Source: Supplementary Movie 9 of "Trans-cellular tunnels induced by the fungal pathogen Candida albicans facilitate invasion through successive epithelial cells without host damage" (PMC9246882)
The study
The authors add the fungus Candida albicans, which grows as filaments called hyphae, to cultured human epithelial cell layers and film single encounters between a hypha and a host cell, following host membranes and looking for host damage.

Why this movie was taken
To tell the host membrane signal apart from the outline of the fungus. The host cells are Caco-2 (an intestinal line), here without the galectin-3 damage reporter used in other movies. The fungus is a BWP17 strain expressing GFPγ-CtRac1 at its plasma membrane. CellMask labels the host plasma membrane and endocytic compartment; it was washed out before the fungus was added, so it does not stain the fungus. Panels, left to right: phase contrast, C. albicans (GFP), CellMask, and a composite (C. albicans green, CellMask magenta). Live widefield imaging, one time point every 10 min; the printed clock runs from -80 to 90 min and its zero is not the time of infection. Scale bar 10 µm.

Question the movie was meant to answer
Where is the host membrane label relative to the fungal outline, and does this change over time?

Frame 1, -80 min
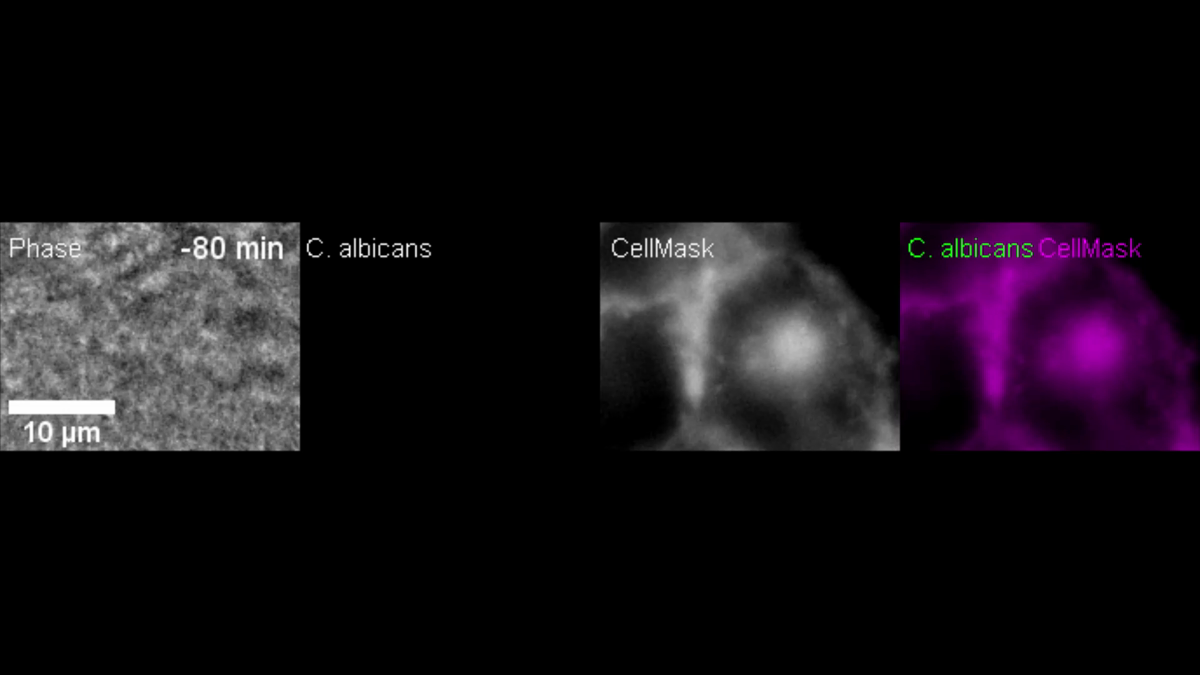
The Caco-2 cells are still without a fungus in this field: the *C. albicans* channel is empty, so any host membrane seen now is the pre-contact baseline. Caco-2 cells form an epithelial sheet joined along their lateral membranes, and they constantly internalise plasma membrane and recycle it through endosomes. CellMask, loaded beforehand, reports both pools here: it is strong along the border where neighbouring cells abut, where two membranes lie side by side, and in a rounded patch several micrometres across inside one cell. That patch is probably dye-loaded endosomes clustered near the nucleus, although widefield blur could add membrane from above or below. The dimmer zone around it is cytoplasm or nucleus with less labelled membrane.

*C. albicans* hyphae elongate from the tip, and GFPγ-CtRac1 will trace the fungal plasma membrane, just inside its cell wall. From other work, hyphae can enter epithelial cells by induced endocytosis or by active penetration, and the host membrane may fold inward around the advancing filament instead of breaking at once. Because the fungus never met free dye, CellMask signal along a hypha should chiefly mean host membrane. The test is whether that signal surrounds the fungal outline, and whether it persists, thickens or is lost.

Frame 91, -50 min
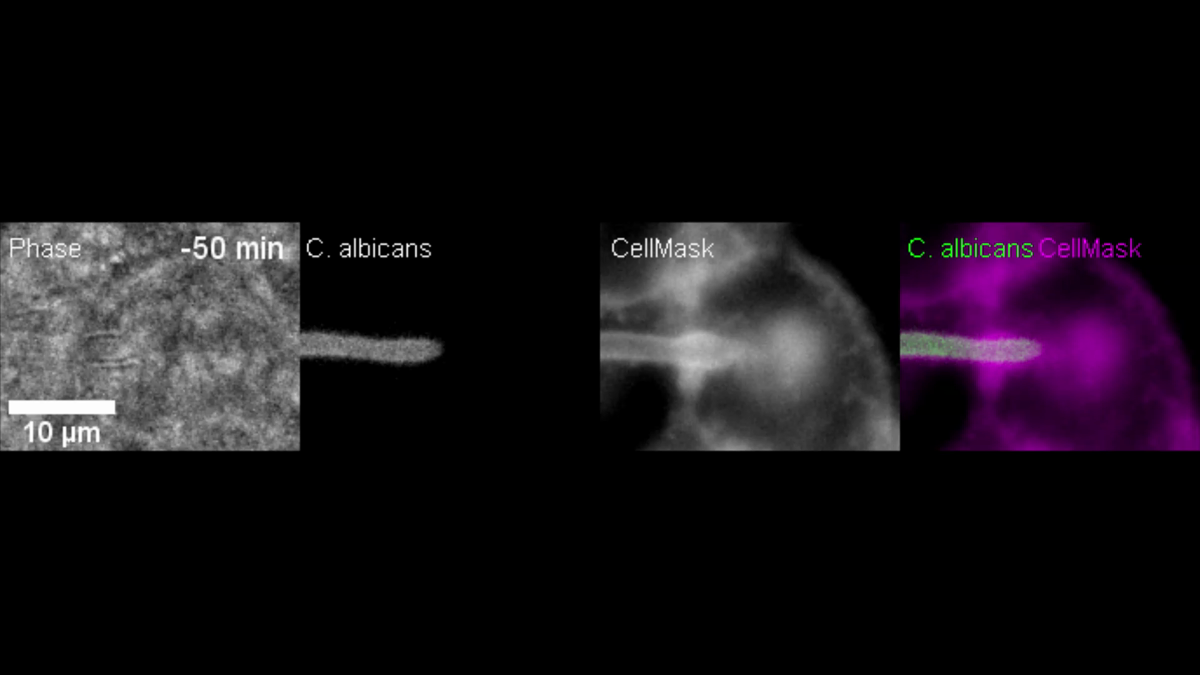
The hypha has grown through the border between two Caco-2 cells, and host membrane appears to stretch around it rather than give way. It enters the field by -70 min, reaches the junction at -60 and lies about 4 µm further on at -50, so its tip advances steadily at roughly 0.4 µm per min with no obvious stall at the border. Polarised secretion and turgor probably drive this growth.

CellMask brightens where the tip meets the junction, then at the crossing forms a bulge wider than the fungal outline, brightest along its flanks, and continues along the hypha toward the tip. This suggests that the neighbour's membrane is folding inward as a sleeve. A faint pair of phase slits flanks the hypha at the same place, so a thin gap between host membrane and fungal wall may already exist just inside the second cell. CellMask already covers the hypha before it reaches the border, probably as membrane from the first cell, though GFP bleed-through or dye transfer could contribute. The endosomal patch looks dimmer and more diffuse at -50, from redistribution or a focus shift.

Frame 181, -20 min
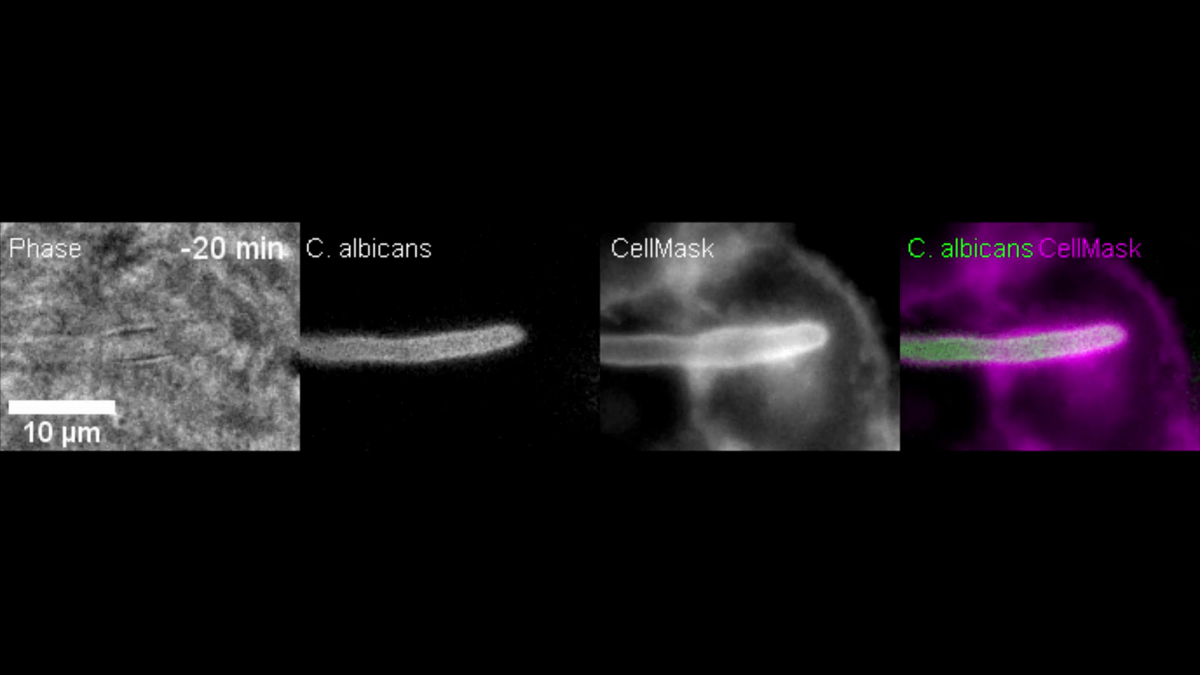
The second Caco-2 cell now encloses the invading hypha in a continuous membrane sleeve that closes around the tip. By -20 min CellMask lines both flanks and the apex, with a rim just outside the GFPγ-CtRac1 outline, as expected for host membrane beyond the fungal wall. The sleeve is about twice as bright past the junction while GFP rises only slightly there, which argues against bleed-through as its main source. Just past the junction the sleeve is slightly swollen, its rims about 3 µm apart at -20, and faint paired phase slits persist there, so the host membrane probably stands a little off the wall.

The hypha gains about 8 µm in 30 min, slowing from roughly 0.3 to 0.2 µm per min and bending slightly. Resistance from the host interior could explain both.

At -40 min a bright CellMask focus sits at the tip, where it meets the endosomal patch. It becomes a cap at -30, then the brightness extends back along the sleeve. The part of the patch left beside the hypha does not dim, so the frames do not show it being used up. Endosomes could still add membrane, but in oral epithelial cells early and late endosomal markers were absent from short invasion pockets, whose lining came largely from the plasma membrane (PMC8755444). Crowding or folding of membrane at the tip, or optical overlap with the patch, is at least as likely. No gap in the sleeve is visible.

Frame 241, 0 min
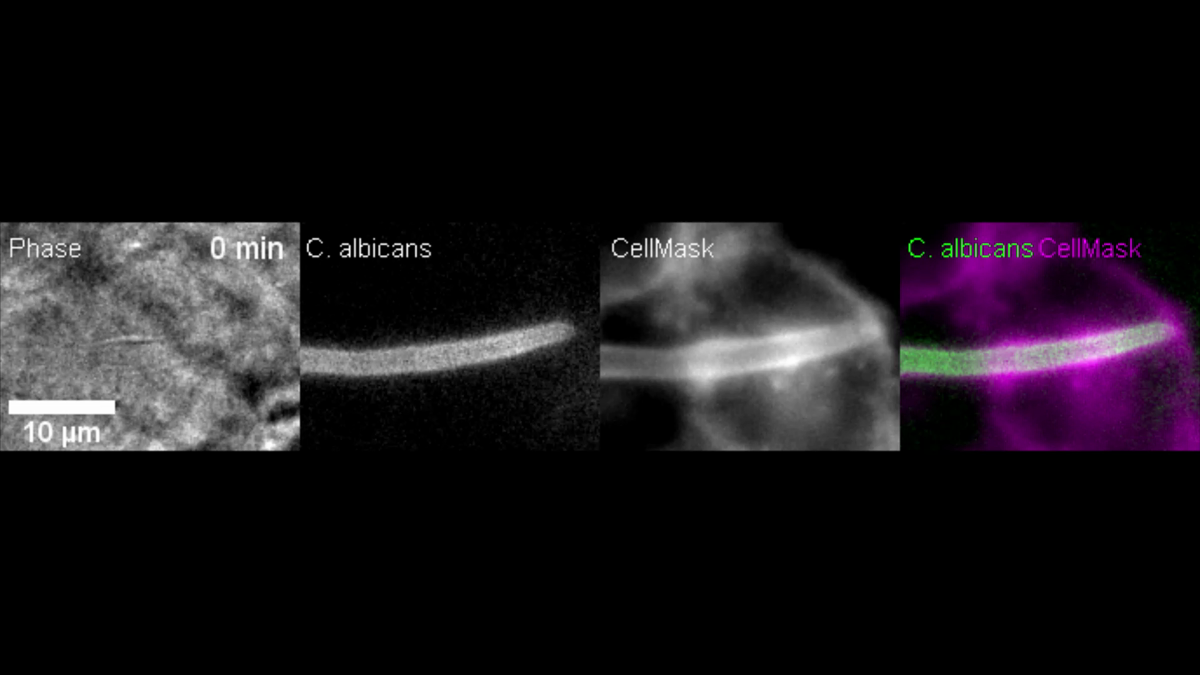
The hypha has crossed the second Caco-2 cell and now presses its tip against that cell's far boundary, which deforms without visibly opening. The tip gains about 4-5 µm in 20 min, slowing in the second half as it reaches the margin. CellMask shows the margin changing from a smooth curve to an angular tent with its apex at the tip, its flank straightening as though under tension. Turgor-driven tip growth probably supplies the push, and the cell cortex and any attachments beyond it the resistance.

The host sleeve still borders both fungal flanks, but its bright apex has faded since -20 min, and label remains strongest further back. Elongation may be outpacing membrane supply and thinning the sleeve there; a tip leaving focus, suggested by its narrower, fainter GFPγ-CtRac1 outline, could look similar. Just past the junction the slight swelling narrows from about 3 to 2.5 µm, and by 0 min only one faint phase slit is clear, so the sleeve is probably drawn closer to the wall, although focus also affects slit contrast. At 0 min sleeve and margin membranes merge optically at the tip, so fusion or breach cannot be judged. Bright puncta beside the hypha are probably remaining endosomes.

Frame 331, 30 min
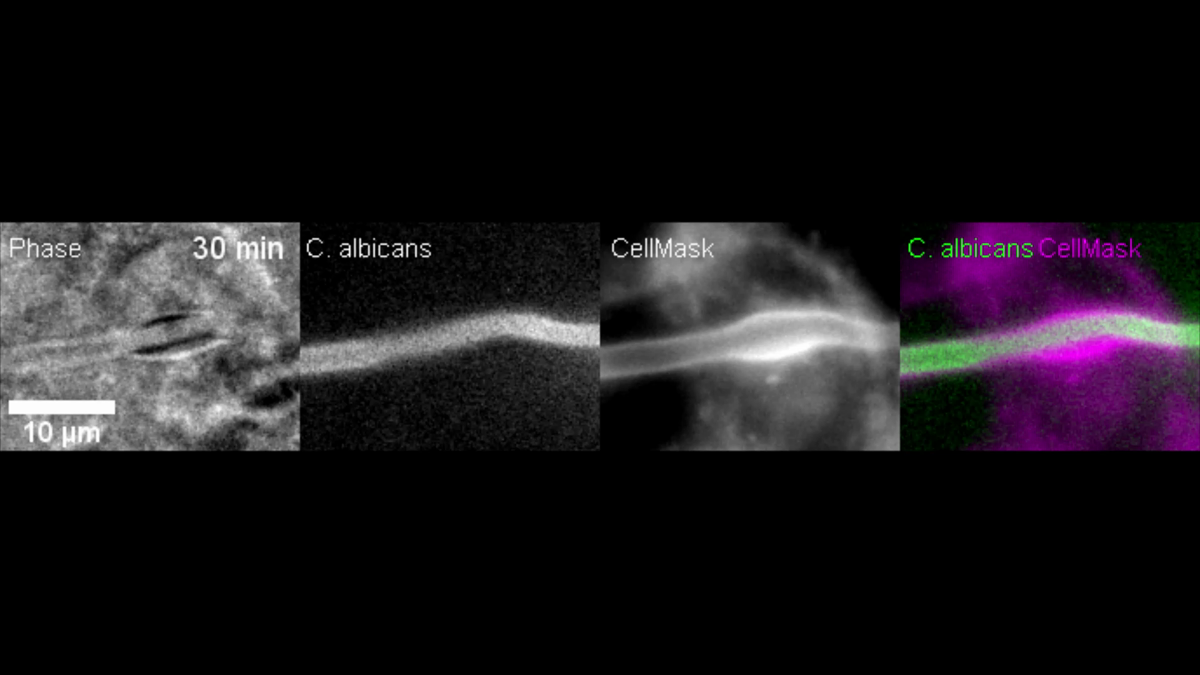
The hypha keeps elongating past the second Caco-2 cell's far margin, while host membrane pulls away from its sides within the cell. The tip leaves the field by 10 min, having grown at least 2.5 µm in that step, so the margin did not stop it. The hypha then arches, and between 20 and 30 min its bend shifts about 4 µm back toward the entry side as the filament bows sideways. Resistance ahead of the out-of-view tip is probably buckling it, as happens to *C. albicans* filaments growing in stiff material (PMC7488538).

CellMask first bows outward on one flank at 10 min, then forms a spindle wider than the GFPγ-CtRac1 outline on both sides, its rims about 3.9 µm apart at 30 min. The phase slits turn from faint lines into dark lenses, first on that flank and then on both, so the thin gap that began near the entry border is inflating into a pocket. By 30 min its centre has moved about 3 µm toward the exit, and it bulges most on the inner side of the bend. Fluid entering the sleeve is the likeliest cause; bending or focus could exaggerate its width. In other work, the fungal toxin candidalysin is found inside host invasion pockets (PMC8755444), but nothing here reports it. The margin stays straight and taut toward the exit, which is too blurred to distinguish breach from stretched membrane.

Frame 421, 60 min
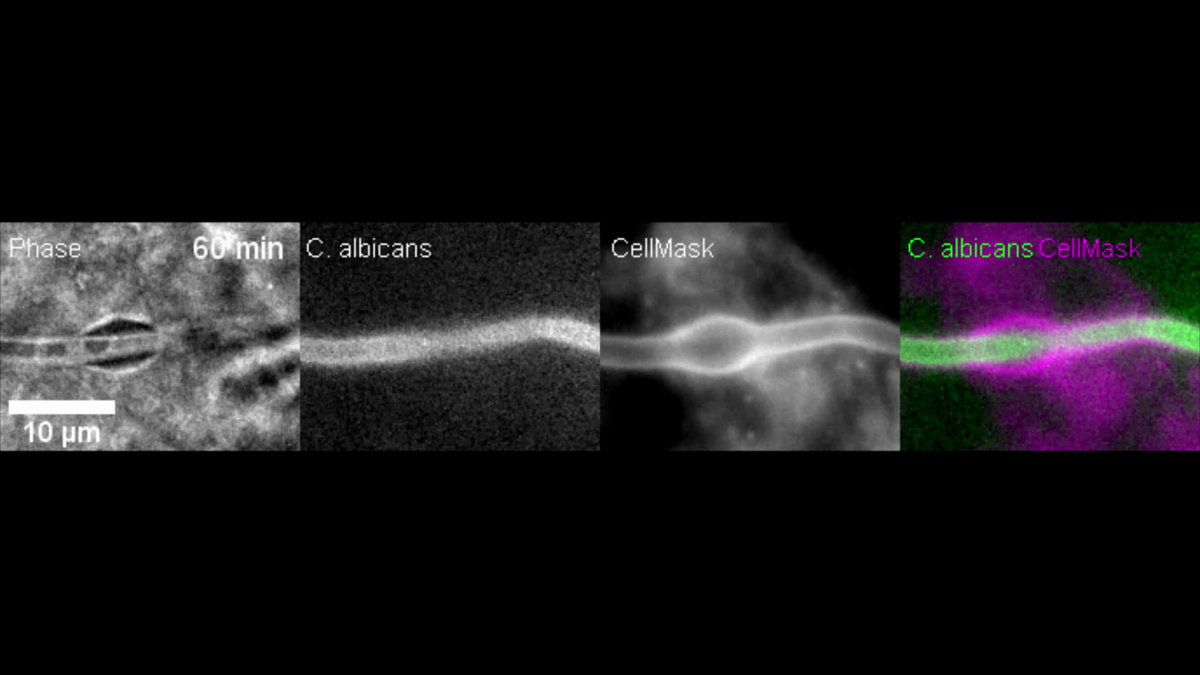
The host sleeve now holds a discrete pocket around the hypha, clearly separate from the fungal outline. Between 30 and 60 min the CellMask spindle shortens and rounds into a symmetrical lens, its rims widening from about 3.9 to 4.9 µm around a 2.5 µm hypha, and the paired phase slits shorten and move with it. Taken as round in section, the space outside the hypha grows by roughly two thirds, so the pocket is still gaining volume, probably fluid drawn in through the sleeve or across its membrane. Electron microscopy of another Caco-2 invasion in this study shows a pale lumen holding vesicles around the hypha, which supports fluid.

The pocket's centre shifts 5-6 µm toward the entry border, fastest by 40 min, while membrane toward the exit closes snugly around the hypha. Some fluid may be squeezed back along the sleeve and rounded up by membrane tension; sideways peeling of membrane could look similar. The hyphal bend moves about 4 µm the opposite way by 40 min, then holds, so the bend does not make the pocket, and the earlier backward shift was not lasting.

GFPγ-CtRac1 stays smooth inside the bulging rim, which rules out bleed-through there. The rim looks continuous, with no collapse suggesting rupture, though widefield could miss small breaks. The far margin now flares inward onto the hypha, and CellMask flanks the filament beyond it, consistent with host membrane drawn along it, a next cell's own membrane, or transferred dye.

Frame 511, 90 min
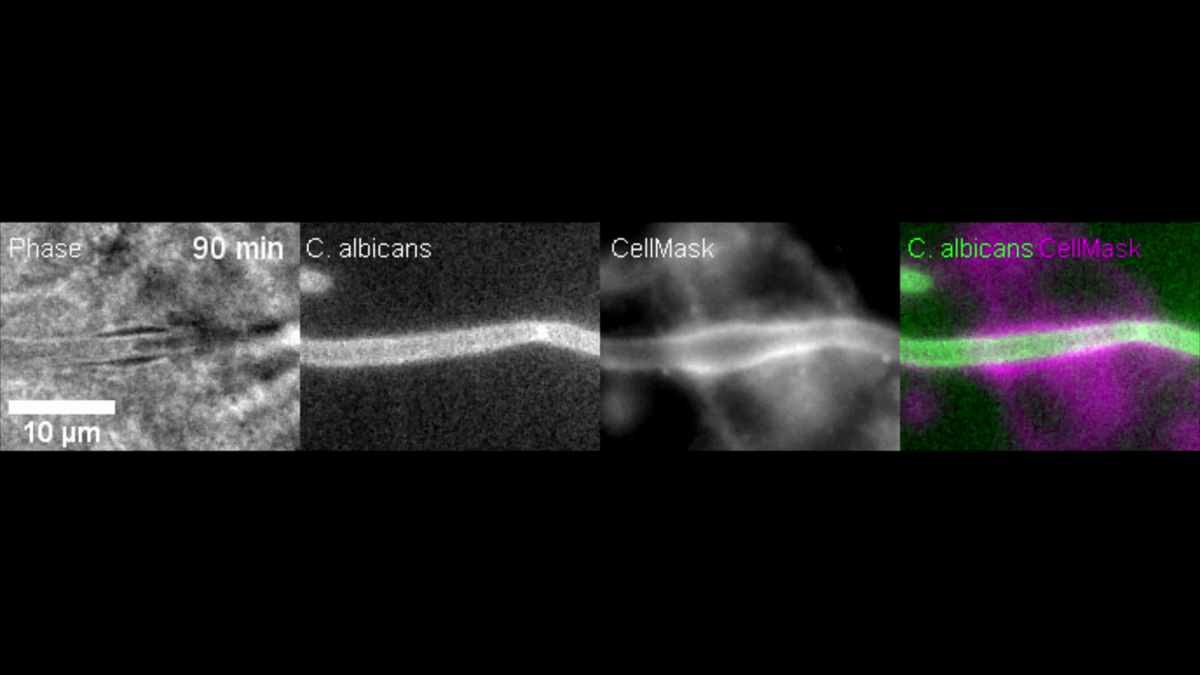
The host pocket flattens back toward the hypha, but host membrane still encloses the fungus. The pocket's rims stay about 5 µm apart until 70 min, then narrow to about 4.3 µm at 80 and 3.7 µm at 90 as it becomes a low, elongated swelling, and its centre slides about 1.4 µm back toward the exit. The paired phase slits thin and close in on the hypha, and the space outside it falls by nearly half, so fluid is probably leaving the pocket: along the sleeve, through its mouth at the entry border, or through a small breach; a focus shift could exaggerate the loss. CellMask persists along both flanks without abrupt loss, so gross rupture is not evident. The GFPγ-CtRac1 outline keeps its width, so the pocket change belongs to the host.

From 80 min, a GFPγ-CtRac1 focus persists at the hyphal bend and by 90 spans the filament like a crossbar, most likely a forming septum, with its doubled membrane, though an early branch site is possible.

A second fungal element appears on the entry side by 80 min and reaches about 3 µm into the field by 90. It shows no CellMask rim, but a diffuse CellMask brightening coincides with it, from blurred host membrane or slight bleed-through, so it is not a clean control. Better evidence that bleed-through is small comes from the entry-side hypha, where CellMask is lower than when the fungus arrived although its GFP has risen by more than half.

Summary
*C. albicans* extends a hypha by tip growth, probably driven by turgor and polarised secretion, and the Caco-2 cell accommodates it by folding its membrane inward as a sleeve. At -80 min CellMask shows only host borders and a probable endosomal cluster. The hypha enters the field by -70 min, reaches the junction at -60 and crosses it by -50. By -20 min a continuous sleeve encloses its flanks and tip. From -50 min the sleeve is slightly swollen just past the junction, with faint paired phase slits; this narrows by 0 min, when the tip pushes the cell's far margin into a tent. By 10 min the tip has left the field, and the gap then inflates: a spindle about 3.9 µm wide at 30 min becomes a lens about 5 µm wide at 60-70 and shrinks to 3.7 µm by 90. The phase slits follow, suggesting fluid between host membrane and fungus. The hypha keeps its width, so the host side remodels. No rupture is evident, although widefield imaging and the lack of a damage reporter mean small breaches could be missed.

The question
Host membrane lies along and just outside the GFPγ-CtRac1 outline, and the relationship changes with time. At -20 min it borders both flanks and closes around the tip, standing slightly off the wall near the entry border; at 0 min the flanks remain enclosed, but sleeve and margin merge at the tip. From 10 min it separates clearly, most at 60-70 min, when rims about 5 µm apart surround a 2.5 µm hypha. By 90 min the gap has narrowed, with membrane still on both flanks. The movie answers clearly within the second cell, best at 60 min, where bleed-through cannot explain the separated rim. On the entry side CellMask ends lower than when the hypha arrived while GFP rises, so bleed-through is minor there too, but widefield blur and possible dye transfer still limit the answer at the exit and wherever membrane fits snugly.

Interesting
1. The pocket inflates, moves first toward the exit and then back toward the entry border, and later deflates. Its estimated volume rises from 30 to 60 min and falls after 70, which favours fluid entering and leaving over redistribution alone. Electron microscopy of another Caco-2 invasion in this study shows a pale lumen around the hypha, and another live Caco-2 invasion swells similarly once the hypha leaves the cell. I am confident of the shape change, moderately so of fluid; volume assumes a round section. A fluid-phase dextran and fast confocal stacks would show whether fluid enters from outside and whether it drains outward or into the cytosol.

2. The sleeve brightens at the tip where it meets the endosomal patch between -40 and -30 min, but the part of the patch beside the hypha does not dim. Endosomal supply is therefore only a guess, and in oral epithelial cells short pockets lacked endosomal markers (PMC8755444). My confidence is low. Tagged Rab11 or VAMP3, with exocytosis blocked, would test this.

3. The far margin tents at 0 min, stays straight, then flares inward onto the hypha from 50 min, while CellMask flanks the filament beyond it. The hypha may carry stretched host membrane outward or into a neighbour, or gain a sleeve from the next cell. The shape change is clear; the exit topology is uncertain. Differently labelled host cells, laser cutting of the margin and correlative electron microscopy could resolve tension, membrane origin and breach.

